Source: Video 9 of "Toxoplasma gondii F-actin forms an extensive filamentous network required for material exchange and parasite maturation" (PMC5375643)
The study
The authors express an actin chromobody (Cb, a single-chain camel antibody that binds F-actin) in the parasite Toxoplasma gondii, to image parasite actin live while the parasites grow inside a parasitophorous vacuole in human foreskin fibroblasts.

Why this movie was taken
It follows the actin probe when calcium signalling is triggered. Parasites expressing Cb fused to a Halo tag were grown for about 36 h, labelled with fluorescent Halo-TMR ligand and filmed on a DeltaVision widefield microscope at 37°C. The calcium ionophore A23187 (20 µM according to the methods) was added after imaging began; the moment of addition is not marked in the two frames seen. Single grey-scale panel: bright signal is Cb-Halo, which labels F-actin, while unbound probe gives a diffuse signal in the parasite cytosol. Host cells do not express the probe. One image per second; no clock is visible in the frames seen. The length of the scale bar is not given for the movie (10 µm in the related figure).

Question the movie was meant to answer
What happens to the Cb-Halo signal and to the parasites after ionophore is added, and with what timing?

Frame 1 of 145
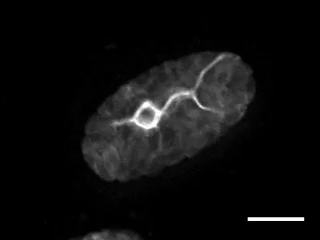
A colony of Toxoplasma tachyzoites is growing inside a parasitophorous vacuole, its cells still joined by a shared F-actin network. After about 36 h of repeated division the parasites are packed into a compact oval, visible as dim, closely fitted bodies because unbound Cb-Halo fills their cytosol. The host fibroblast carries no probe, so it stays dark; part of a second vacuole lies at the field edge.

Cb-Halo is concentrated in a thick ring around a dimmer core, with branching cables running between the parasites toward the vacuole's periphery. The ring probably surrounds the residual body, the remnant left by division, though it could be a junction of tubules enclosing a space. In other work, such actin-rich connections link parasite cytosols, let material pass between them and help keep division synchronous.

Ionophore is added only after imaging begins, so this is the resting state: network intact, colony compact, no parasite outside. A23187 will raise calcium, which is known to trigger microneme secretion, actin-myosin gliding and egress. The parasites must then separate, so the test is whether the network is dismantled before they move or simply torn as they leave, and whether F-actin reappears elsewhere in each cell.

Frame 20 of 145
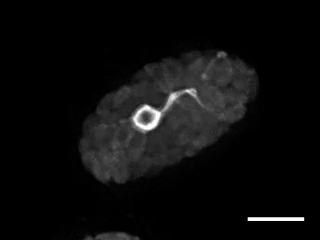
The parasites are dismantling their shared F-actin network from its outer ends while still packed inside the vacuole. Times here count recorded images, nominally one per second, because the film repeats each image two or three times. The network is nearly steady for about 3–4 s. Its distal branches then fade, one losing about half its contrast by 6 s, and over the next 1–2 s the thin branches beyond the ring largely vanish. The long one toward the vacuole edge is reduced to two dots joined by a faint trace. The ring and its thickest cable persist, the cable now kinked and thickened in places.

Such speed suggests that ionophore has arrived and calcium is driving filament severing or depolymerisation, though the addition is unmarked. The dots and kinks could instead be tubules snapping and recoiling as parasites shift. The ring's rounder outline fits loss of pull from its branches. The thick cable keeps its contrast while the branches lose theirs, so a focus change alone is unlikely.

The parasites' outlines are more distinct and the colony edge is more lobed, so neighbours are probably loosening. None has left, so breakdown begins before egress.

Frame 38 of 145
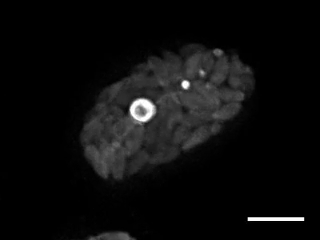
The parasites have now lost their last major connecting cable, leaving the residual-body ring and a few compact F-actin remnants. The cable thins and dims over about 7 s while keeping its course between ring and branch point, fading slowly at first and mostly in the last 2 s, to a trace. This gradual loss weakens the snap-and-recoil idea and favours filament disassembly, probably by calcium-driven severing, or drainage of the tubule's contents toward its ends. The ring's signal, which had dipped, climbs back over the same period, which would fit drainage, although the ring is close to saturation and focus may contribute.

Not all the actin dissolved. The branch point rounded into a bright dot as its arms shortened and disappeared within about 4 s, and the ring became rounder and slightly tighter. Both fit membrane-bound remnants contracting once their tubules no longer pull on them, with some filaments more resistant or gathered there.

Meanwhile the parasites became distinct elongated bodies with dark gaps between them, most clearly at the end beyond the dot, so they are separating as the network goes. None has left the vacuole, and no consistent new F-actin pole is visible within individual cells yet.

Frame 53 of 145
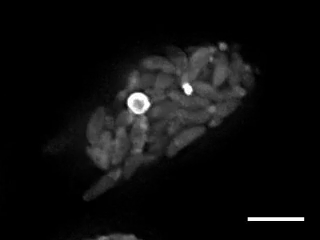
The parasites have switched from separating to moving, and the first are now leaving. One slides out lengthwise from the colony's edge, its tip emerging about 3–4 s into this interval and nearly its whole body clear by the end, some 3 s later. A faint, out-of-focus shape beyond the same end is probably another. Others have turned or shifted, opening gaps where cells were tightly packed. This fits calcium-triggered microneme secretion and actin-myosin gliding, with the vacuole membrane presumably breached, though it is unlabelled. Egress thus starts roughly 11 s after the outer branches collapsed, so most connections were dismantled beforehand rather than torn by departure.

The ring and bright dot stay behind as discarded actin-rich remnants. The ring looks oval for a single image and then round again as it shifts slightly, so moving cells probably jostled it during that image.

The leaving parasite is brighter at its trailing end, and some others have brighter ends. This may be F-actin gathering at the basal pole, as described in motile parasites (PMC6372287), but overlapping cells could also explain it.

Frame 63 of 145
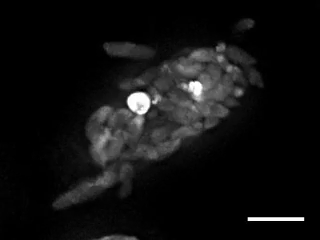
Egress has spread from single leavers to exits on several sides of the colony. One parasite works free of the flank above the ring within about 3 s and lies wholly outside. Another is clear beyond the opposite end from the first leaver, where neighbours protrude, and a third noses out beside that leaver. The blurred shape seen earlier lengthens into a parasite-sized body, travels farther from the colony and fades from view in about 4 s, so a second parasite was already fully outside, above or below the focal plane. Such scattered exits suggest that each parasite has switched on its own gliding motor, with the unlabelled vacuole membrane breached or locally penetrated. Cells still inside turn and bend around one another.

The first leaver advances lengthwise and keeps a brighter trailing end until it overlaps another body, probably a follower. This strengthens the case for basal F-actin, but the parasite freed above the ring shows no clear bright pole.

The ring barely moves while its dim core largely fills in, through collapse, tilt or refocusing. The dot shifts and becomes lobed, and ragged fragments appear beside the ring where the cable had been, so moving parasites are probably deforming or displacing remnants of the network.

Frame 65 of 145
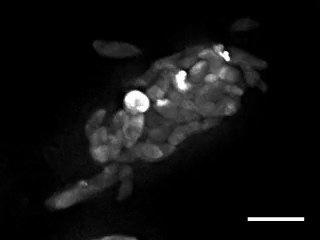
The parasites are now gliding independently, and their movement is dragging the abandoned network remnants about. From one recorded image to the next, nominally 1 s, the parasite freed above the ring moves over a quarter of its body length further away, with both ends advancing together. That is true displacement, at a pace that fits actin-myosin gliding. Two parasites protruding from the far end also edge outward, while cells inside turn and reshuffle.

The large lobed remnant shifts by about a third of a parasite length and stretches, far more than the ring moves. Neighbours probably push or tow it, and part of its stretched outline may be movement during the image. The fragment beside the ring becomes compact and bright, as does a cluster at the far edge. Refocusing or clumping could explain this better than new actin assembly within a single image interval.

The ring's dim core is slightly clearer again, so its earlier filling was probably tilt or focus, not collapse. The first leaver now looks brighter toward its front, with a speck about one body length behind its tip. The speck may mark its basal end, but the broader glow, probably where a follower overlaps it, no longer supports a basal pole.

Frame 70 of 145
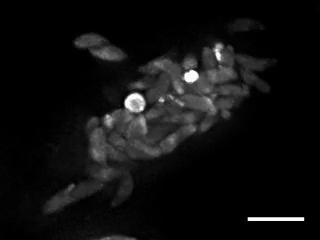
The colony is breaking into independently moving parasites, no longer held in the compact oval. In about 2 s, dark gaps open along the flank near the larger remnant, the far-end leavers fan outward and the parasite beside the first leaver slides further out as a crescent. The first leaver barely advances, so gliding is not uniform. Two overlapping bodies now lie beyond the flank. Each is nearly parasite-sized; one covers the place the flank leaver held a moment before and the other lies ahead of it along its path. The simplest reading is one parasite that jumped forward while the image was being recorded and so appears twice, although a second cell could have come into focus.

The larger remnant changes from lobed to nearly round within 1–2 s, and the ring becomes smaller and more regular. Both could be membrane-bound sacs relaxing once released, although focus may affect ring size and movement during an image may create lobes. The fragment beside the ring splits into a speck and a short streak, probably pulled apart by passing cells.

The first leaver's frontal glow has gone, while a streak persists near its rear. This modestly revives the case for basal F-actin, but towed network debris remains possible.

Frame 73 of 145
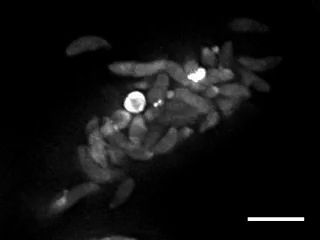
The parasites are now leaving rapidly along the flank above the ring. From one image to the next, nominally 1 s, a file of overlapping, end-to-end bodies reaches about three-quarters of a body length further out, faster than the earlier flank leaver. Tachyzoites gliding in a 3D gel reached about 2 µm per second at most (PMC3906025), so a jump this large may include a cell rising into view, or the true interval may be longer. Followers may be sharing one exit, but nothing here shows the membrane. Beyond them, the overlapping pair has become a single, dimmer crescent further along the same path. This fits one fast parasite that had been recorded at two positions, with no need for a second cell or for squeezing through a gap.

The bright streak near the first leaver's rear has advanced by about a third of a body length as the leader blurs out of focus. This favours material attached to or inside its trailing end, either basal F-actin or towed debris, although a follower overlaps there.

The larger remnant is lobed again, pointing toward the last parasite in the file, so its rounding was not a lasting release. The ring stays put and round, while gaps keep widening inside the colony.

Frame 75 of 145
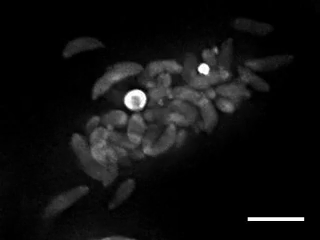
The leading flank parasite breaks out of the file and glides clear. From one image to the next, nominally 1 s, its tip swings well over half a body length around the ring, and its rear separates from the follower, leaving a crescent-shaped cell curved along its path. This matches the curved gliding known from other work and shows that end-to-end bodies were separate cells, not joined by a lasting tether. The leader's brightest patch lies mid-body rather than at its rear, so this cell gives no support for a basal F-actin pole.

As the file moves off, the larger remnant drops its lobes, shrinks to a compact sphere and shifts outward, away from the leader. Recoil after release from passing parasites fits, and a small sphere that now moves less during each image would also look rounder; focus may affect its size. The fragments beside the ring fade sharply, through defocus or disassembly.

The first leaver's streak is gone, either out of focus with that cell or dispersed, so the test remains open. Far-end parasites continue outward, cells inside bend and turn, and the ring holds its place.

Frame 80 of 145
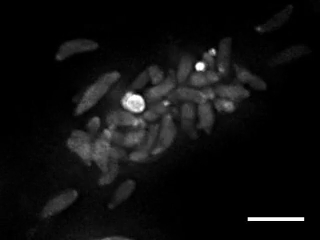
The escaping parasites keep gliding, and two now brighten at the trailing end, the best evidence so far for basal F-actin. Beyond the larger remnant, the outermost parasite turns outward and advances well over half a body length in about 2 s. The image in between shows a body too long for one cell, covering both its old and its new position, so the parasite probably moved while that image was being recorded. A speckled Cb-Halo patch sits at the rear of the old position, and a compact point then sits at the rear of the new one. The signal has therefore travelled with the cell, as basal F-actin would. The former file leader straightens and slides over half a body length further, its rear also brightening after about 1 s, then fading. This revises my view that the leader lacked a bright rear pole, but focus changes or attached debris remain possible, and the slower parasite ahead of it shows no bright rear.

The ring's core fills in and a lobe appears on its outer side, through deformation, tilt or an overlapping fragment. Inside, parasites straighten and gaps widen, while one below the colony barely moves, so motility remains uneven between cells.

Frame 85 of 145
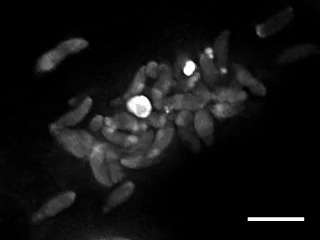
The parasites keep escaping in bursts rather than at a steady pace, and basal F-actin remains cell-specific. The outermost parasite beyond the larger remnant barely advances, yet its rear point spreads into a cap along the basal end, as expected for F-actin inside the cell rather than towed debris. In other work, calcium ionophore triggers an apical-to-basal F-actin flux that ends in such basal accumulation (PMC6372287). A neighbour beside that remnant slides outward with a bright spot at its rear. The former file leader glides about half a body length without keeping a bright rear.

The parasite ahead of it creeps for about 1 s, then in the next image appears as a longer body with a waist midway. Its rear half covers the place the cell has just held and its front half lies ahead, so this is more likely one parasite recorded before and after a fast jump than a cell squeezing through a barrier.

Behind them, the clustered parasites splay apart and those inside bend around one another. The larger remnant shows two round lobes, each about as big as the earlier sphere, and then an oval as it shifts; movement during the image could produce this without any change of shape. The ring loses its side lobe, turns angular and moves slightly. Both persist as actin-rich bodies.

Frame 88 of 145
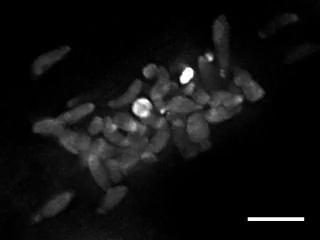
The parasites are still leaving one by one, but the latest image, nominally 1 s later, weakens two of the rear-end signals as evidence for basal F-actin. The outermost far-end parasite loses most of its cap as its whole body dims and blurs, so defocus explains this better than disassembly. Beside the larger remnant, a leaver's tip advances over a third of a body length while its bright rear spot stays put, breaking into faint specks. The span is now too long for one typical tachyzoite and still covers the cell's previous position, so it was probably recorded twice as it jumped forward; two overlapping cells are possible and a stretched cell or trailing tether is less likely.

The waisted parasite beyond the flank is now a smooth single body of normal length at the forward position only. This supports a cell recorded twice during a fast move, not release from a constriction.

Another parasite protrudes lengthwise from the end nearest it, while one beside the ring slides and turns past it. The ring becomes round and dimmer with its core visible again, so its angular shape was temporary, caused by jostling or tilt.

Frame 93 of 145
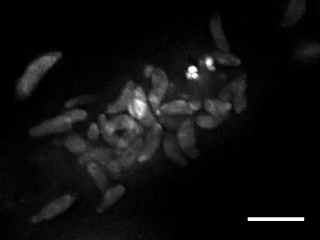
The escaping parasites are now disturbing both actin-rich remnants. The larger one shifts by about a third of a parasite length, changing from an oval to three joined lobes and then to a tight cluster of beads. It may be several vesicles packed together, but the lobes are round and about the size of the compact sphere it formed earlier, so one small body moving while each image is recorded could look the same. A parasite slides past the ring, its pointed tip emerging on the outer side in the last image. The ring looks narrowed, squeezed by or overlapping that cell.

The overlong leaver near the beads is now one normal-sized crescent at its forward position, which fits a fast parasite recorded twice. A second parasite then appears behind it. The neighbouring bright spot stays beside the beads as the dim cell under it disappears, so it was probably debris rather than basal F-actin.

Beyond the flank, the outermost parasite advances nearly half a body length along a curve, mostly in the last second. It again looks longer, broader and brighter than one cell for that image, the sign of a jump during recording. Other parasites still radiate from a small bright dot near the ring, perhaps a residual rosette centre.

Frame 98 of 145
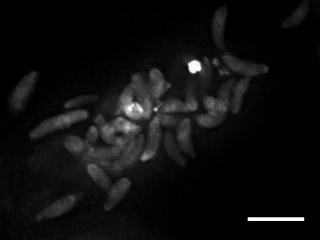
The escaping parasites are still gliding unevenly, and the larger remnant holds together rather than breaking up. Its beads regroup within one image, nominally 1 s, into a two-lobed mass, then a bright, compact knobbly cluster. Packed vesicles sharing a membrane or F-actin scaffold would fit, as would one small body blurred by its own movement; focus may exaggerate the change.

The leaver next to it pushes its tip over half a body length outward in about 2 s, fastest at first. The spot behind it fades to a few specks that stay behind, so basal F-actin is unlikely there. This cell is slightly brighter at its leading tip.

The outermost flank parasite travels about as far and is again the length and brightness of one cell, as expected if its earlier enlargement came from a fast move. Parasites fan apart above the ring, which loses its narrowing and becomes rounder and strand-textured, so its squeezing was temporary.

Around the small bright dot, several parasites still radiate while barely advancing. That arrangement supports a residual rosette centre, with its cells not yet dispersing even though the large network has gone.

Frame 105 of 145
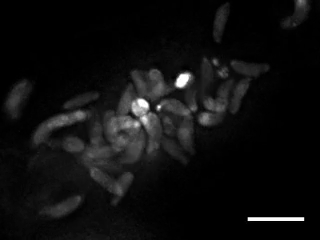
The remaining parasites are loosening from the small rosette, while most leavers creep only short distances. The curved parasite keeps one end against the small bright dot, but the cell below it moves its near end away toward the ring. The dot therefore looks less like a centre holding all its neighbours together and more like a remnant at one cell's end.

That lower parasite is bright at its far end for about 2 s, then in the next image dims there and brightens beside the ring. Cb-Halo switching poles could mean F-actin relocating before movement, but an overlapping cell or tilt is equally plausible. The outer cell with a newly bright colony-facing end is likewise only a candidate for basal F-actin.

The larger remnant broadens, narrows again and shifts about half a parasite length inward over about 3 s, meeting a pointed parasite tip that may be towing it. The ring becomes a filled, smooth sphere, fitting a membrane-bound residual body rounding up once free of neighbours, though tilt could also fill its core.

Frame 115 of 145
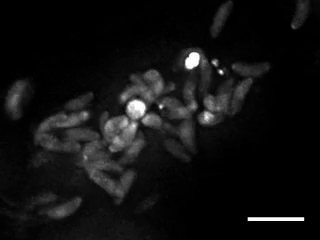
The parasites still inside are reorienting and working outward, while many that left earlier have almost stopped. Between the ring and the first leaver, a body slides out of the cluster, and one that had looked like a short oval lengthens to full size, probably by tipping into the focal plane. Faint, blurred parasites also appear beside the first leaver, so more cells are outside than the focal plane shows. Another bends around the ring's upper side, and the cell below the ring swings away, foreshortening to an oval with a tapered tail.

That cell's bright near end disperses within about 2 s, so the apparent switch of poles left no lasting F-actin accumulation. At the opposite end of the colony, the curved, most distant leaver keeps a bright colony-facing tip while barely moving. Basal F-actin is possible there, but it does not by itself predict speed.

The larger remnant splays into lobes, jumps outward by about a third to half a parasite length within one image, then regathers. The splayed image may partly record that movement. It leaves behind the parasite tip it had met, weakening the idea that this cell was towing it. The residual-body sphere stays put and fills more evenly, fitting a stable, discarded remnant, although tilt could contribute.

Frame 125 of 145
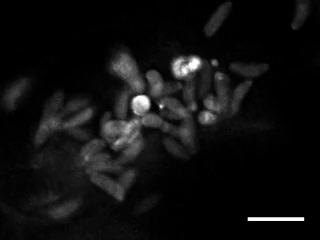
The residual body's neighbours are now breaking away while the small rosette stays almost still, so motility is switching on cell by cell. Above the residual-body sphere, the bent parasites separate within about 2 s. One settles along the sphere's side, and another straightens to point outward. In the last second its tip advances and blurs, so it is probably gliding upward out of focus as well. The sphere shifts slightly and is briefly oval before rounding up, which fits a deformable sac nudged by passing cells or one recorded in mid-shift.

On the first leaver's side, a parasite foreshortens, then swings to lie crosswise. Its bright end fades within about 1–2 s, probably because it was seen nearly end-on. A bright colony-facing tip on its neighbour is lost too, weakening that candidate for basal F-actin. The most distant leaver, at the opposite end, keeps its bright colony-facing tip throughout while scarcely moving, so it remains the better candidate.

The larger remnant again loosens into grains, regathers and spreads, still without dispersing. Specks beside it now overlap a parasite's outer tip, so that bright pole may be debris.

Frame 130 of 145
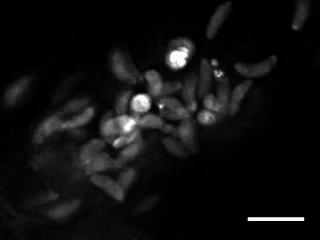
The parasites are still leaving in short, uneven bursts, and the larger actin-rich remnant has come clear of the cells it was touching. Within about 1 s its grains gather into a smooth bright lobe joined to a second mass. It then moves outward by roughly a quarter to a third of a parasite length, ending as a tight lobed cluster partly surrounded by a dim rounded rim. The rim may be a sac holding unbound Cb-Halo around dense F-actin, but a defocused view of the same body as it moves, or a curled parasite behind it, could look the same.

Beyond the remnant, a crescent-shaped leaver glides about a fifth of its length and bends. Nearby, specks brighten into granules just past another parasite's outer tip as that tip dims, which strengthens the debris reading. The parasite above the residual-body sphere draws its rear away but its tip barely advances, so tilting out of focus is now likelier than steady gliding. On the first leaver's side, one cell separates from the fan and blurs.

Below the sphere, beaded signal becomes a compact bright patch from one image to the next; clumped debris or overlap is likelier than new polymerisation. The small rosette barely changes.

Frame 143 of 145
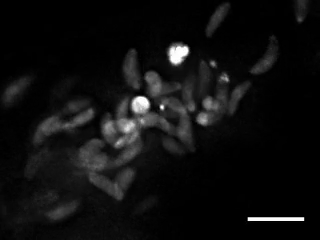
The escapees keep moving in short bursts around a core of parasites that barely stirs, and nothing rebuilds the connecting network. The crescent-shaped leaver creeps for about 3 s, then swings and slides along its curve in the last 2 s, ending over a third of a body length further out. The parasite above the residual-body sphere looks doubled for one image, then sharpens as one slender cell in the next. The doubled shape covers its places before and after, so this is most simply one cell turning quickly back into focus while the image was recorded.

The larger remnant tumbles: its bright lobes pass from one side of the dim rounded body to the other in about 2–3 s, then hide or lose it. Because the two travel together, the rim is more likely part of the remnant, as an attached sac or a defocused view of it, than a parasite behind it.

Below the sphere, the bright patch spreads within 1–2 s, so it was not lasting polymerisation. The most distant leaver edges outward with its colony-facing tip still bright, about twice as bright as its mid-body by the end. That lasting signal makes it the strongest late candidate for basal F-actin. The residual-body sphere stays round and put.

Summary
*Toxoplasma* tachyzoites in one vacuole share an F-actin network that joins them around a probable residual body. After a presumed rise in calcium, they separate and leave by gliding. The film contains 58 different images, each repeated two or three times; at the stated one image per second it covers about 57 s, and the times below use that scale. At the start, Cb-Halo marked a thick ring and branching cables within a compact colony. The network was nearly steady for 3–4 s, then its thin outer branches faded and had largely collapsed by about 8 s. The main cable faded gradually and was nearly gone by 15 s, as the parasites became distinct bodies. The first parasite's tip emerged at about 18–19 s and its body was nearly clear by 21 s. By about 25 s parasites were leaving on several sides, and by 26–32 s they were gliding independently as the colony broke up. Later movement came in uneven bursts, and many cells had still not dispersed at 57 s. The ring rounded into a sphere and a lobed remnant was pushed about, but no connecting network reformed.

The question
The movie answers this partly. Frames 1, 20 and 38 clearly show network breakdown, outer branches first, before any parasite leaves. Frames 45–53 show egress starting about 11 s after the outer collapse, and frames 63–80 show it spreading. This order agrees with the published description of network loss in under 60 s, before motility (PMC10902351). Loss is selective: the ring and compact remnants stay bright to frame 143, so bleaching alone cannot explain it. Filament disassembly is likely, but drainage or rupture of tubules is not excluded. Delay from ionophore cannot be measured because addition is unmarked, and without a vehicle control its causal role is assumed. F-actin relocating to the basal pole is supported in a few cells but not shown generally. In frames 78–85 a rear patch travels with one escaping parasite and spreads into a cap, and the most distant leaver keeps a bright colony-facing tip from about frame 115 to 143. Several other end signals looked like debris, overlap or defocus.

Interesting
1. Network parts differ in stability: thin branches go first, the thick cable later, and the ring persists. Filament bundling, or limited access to severing factors, could protect the core. The order is clear in this vacuole; the cause is a guess. Depleting actin depolymerising factor or formins, with fast volumetric imaging, would test it.

2. Escaping parasites move in jumps fast enough to be recorded twice in one image. At frames 70, 78, 85, 93 and 135 a single cell appears doubled, overlong or waisted, covering its places before and after, and then returns to one normal body. The doubling is fairly certain; that the image is built up over time, perhaps from focal planes, is a guess. The larger remnant's repeated lobes, often the size of its resting sphere, may arise the same way, so whether it is packed vesicles is open. A faster single-plane recording and a membrane marker would distinguish these.

3. Parasites in the same vacuole respond unevenly: some leave early, others barely move for more than 30 s afterwards. Differences in calcium, microneme secretion or physical obstruction could explain this. The unevenness is clear, although focus hides some movement. Combining a calcium reporter with Cb-Halo and a vacuole-membrane marker in 3D would test it.

